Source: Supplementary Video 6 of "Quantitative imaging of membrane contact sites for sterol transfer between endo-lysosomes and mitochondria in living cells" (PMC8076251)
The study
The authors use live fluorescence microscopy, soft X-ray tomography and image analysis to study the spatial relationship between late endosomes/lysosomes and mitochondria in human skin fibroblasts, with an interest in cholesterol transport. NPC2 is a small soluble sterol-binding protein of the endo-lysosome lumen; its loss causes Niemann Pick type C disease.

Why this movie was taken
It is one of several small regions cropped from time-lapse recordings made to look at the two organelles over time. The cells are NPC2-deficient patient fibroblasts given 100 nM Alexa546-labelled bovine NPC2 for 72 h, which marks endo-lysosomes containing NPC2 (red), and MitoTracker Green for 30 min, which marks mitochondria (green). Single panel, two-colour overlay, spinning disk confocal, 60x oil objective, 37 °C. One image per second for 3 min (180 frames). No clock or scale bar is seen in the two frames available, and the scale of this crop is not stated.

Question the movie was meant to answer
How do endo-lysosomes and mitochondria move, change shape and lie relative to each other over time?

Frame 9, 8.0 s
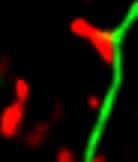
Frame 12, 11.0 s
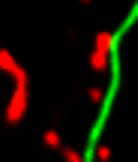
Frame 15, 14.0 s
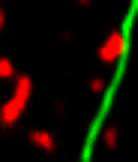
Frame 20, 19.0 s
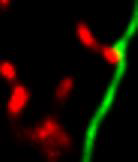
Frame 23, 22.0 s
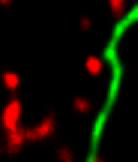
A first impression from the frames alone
Repeated endo-lysosome contact and spur-like deformation at one mitochondrial site before a branch grows there. Seen: a pointed kink with NPC2 overlap and a short MitoTracker spur at 8 s, a second peak drawn toward the endo-lysosome at 19 s, a compact bud at 22 s, then a thin branch from 23 s that starts at about this stretch of the parent. The branch tip trails the endo-lysosome at 25-27 s, and the two move together at 30-33 s. This looks like failed tugs followed by a successful one, or a site primed by earlier contact. Known: motors can pull thin tubules from mitochondria, and moving endosomes can pull ER tubules. Inference: an endo-lysosome could seed or tow a mitochondrial branch. The visible gaps at 22-25 s require an unlabelled link, such as ER, or a shared microtubule track.

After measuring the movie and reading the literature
Mitochondrion spurs beside a lysosome, then branches
In one cell, a short spur twice rose from a mitochondrion beside a lysosome and sank back, then a lasting side branch grew from nearly the same place and its tip moved with the lysosome; the one other branch in the movie began with no visible lysosome contact, so the cause is untested.

What cannot be settled comes first. This is one event in one cell, with no motor, tether, ER or microtubule label. Whether the endo-lysosome causes the branch is untested, and the movie's other branch speaks against it as a rule.

The description itself holds. In green alone, a spur grows at frames 7-9 where an endo-lysosome overlaps the mitochondrion, and is gone by frame 12. A smaller peak rises at frames 19-20 and is flat at frame 21. A bud appears at frame 23 and a thin branch at frame 24. Both retracted spurs (2 of 2) had endo-lysosome overlap. The branch starts from nearly the same stretch, judged by a bright node that drifts down with the tube, but that node was there in frame 1. So a place primed by earlier contact cannot be told from a place that was already special.

Timing adds something. The lower body of a splitting endo-lysosome has moved off at frame 22, before any bud. Tip and endo-lysosome then move together. After the motion of the branch base is subtracted, step correlation is 0.66 at zero lag, 0.65 with the tip one second later and 0.21 the other way (frames 24-39); the fully automatic window gives 0.62, 0.62 and 0.22. Common drift is therefore excluded. Yet lags 0 and +1 are equal, and the growth phase alone (frames 24-33) is not significant at zero lag. Two earlier tip trackers that often failed gave no correlation.

Against a lysosome-pulls-branch rule: only 1 of 2 branches followed contact, since the second begins at frames 54-57 with the nearest red some 30 px away or more. At least three contact episodes gave no spur. Gaps of 4-11 px separate the two at frames 22-26. In Video 7 a mitochondrial end keeps extending after endo-lysosomes leave. None of 5 movies opened showed the full sequence, in a coarse survey.

The best reading is motor-driven tubulation along a shared path, tethered or not. The source paper says this of the same video and shows it in Fig. 7B; Figs 8-10 do not single it out. Pulling of mitochondrial tubules, their retraction, and hot spots at ER contacts are in print. What is left is small: two retracted spurs, nearly one site, and endo-lysosome-first timing, seen once. Whole-field counts against shuffled positions would test it.

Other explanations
Shares below divide the whole with the 60% above.
(a) The LE seeds and tows the branch through a tether: about 15%. For: LE leaves first, lag +1 exceeds lag -1. Against: gaps, equal lags 0 and +1, second branch without contact, n=1.
(b) Tubulation independent of the LE at a hot spot such as an ER contact, with chance following: about 20%. For: second branch; ER hot spots are known (PMC7478960). Against: base-subtracted co-movement.
(c) Artefact of bleed-through, channel delay or projection: about 5%. Spurs are seen in green alone, so they are real. One EMCCD camera is described, so sequential channels are likely (inference); a sub-second delay could widen the gap at frames 22-24 but not at 25, when the LE hardly moves. Images are deconvolved and JPEG-compressed, and contact in one plane is not membrane contact.
Priming by earlier contact is a separate question: about 8%; the node is already there in frame 1, so order cannot be tested.

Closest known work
Nearest opened: PMC8076251 (source): same event and the same shared-track reading. Left as new: two retracted spurs at nearly the same stretch, LE-first timing, and one counter-example.
PMC10998583 (opened, passages): pulling force draws mitochondrial tubules, which may disconnect or retract; says motors or hitchhiked organelles can do it, citing Wang 2015 and Guo 2018. Differs: optogenetic kinesin, not endo-lysosomes at one site.
PMC7478960 (opened, passages): KIF5B/Miro tubulation mostly at ER contacts; no lysosome role found.
PMC4650629 (Wang 2015): not in the open collection, unread. Guo 2018: seen only as a citation, unread; it may hold this case.
PMC11318672 and PMC8429648: abstracts only (ER hitchhiking; ER-lysosome-mitochondrion contact in division).

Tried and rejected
Tests the claim needs: (1) co-movement beyond parent drift: run, passed for frames 24-39 and 27-39, not significant at lag 0 for 24-33 without subtraction. (2) Contact versus spur sites: run but not independent, with two or three episodes, near-constant contact and rows flagged within 6 px of red. (3) Branch sites against shuffled positions over many mitochondria: cannot be run, 2 branches only. (4) Order of motion below 1 s: cannot be run. (5) Motor, tether, microtubule or ER tests: cannot be run.
First tip tracker lost the faint branch and gave correlations near zero (lag 0 -0.09). Second failed at frames 25-26 and gave 0.11 for frames 24-37 (p=0.37) and 0.16 for 24-45. Tips at 24-26 were then set by hand; frames 27-39 are automatic. The late window 37-53 gave 0.41 (p=0.023) but the tip overlaps the parent there, so it is not used. Contact-free protruding rows at frame 22 are a slanted parent; two rows at frame 23 belong near the new bud, when the LE had already moved off. Bud coordinates at frames 52-54 and 57 in a check partly catch the first branch. No physical scale was assigned.

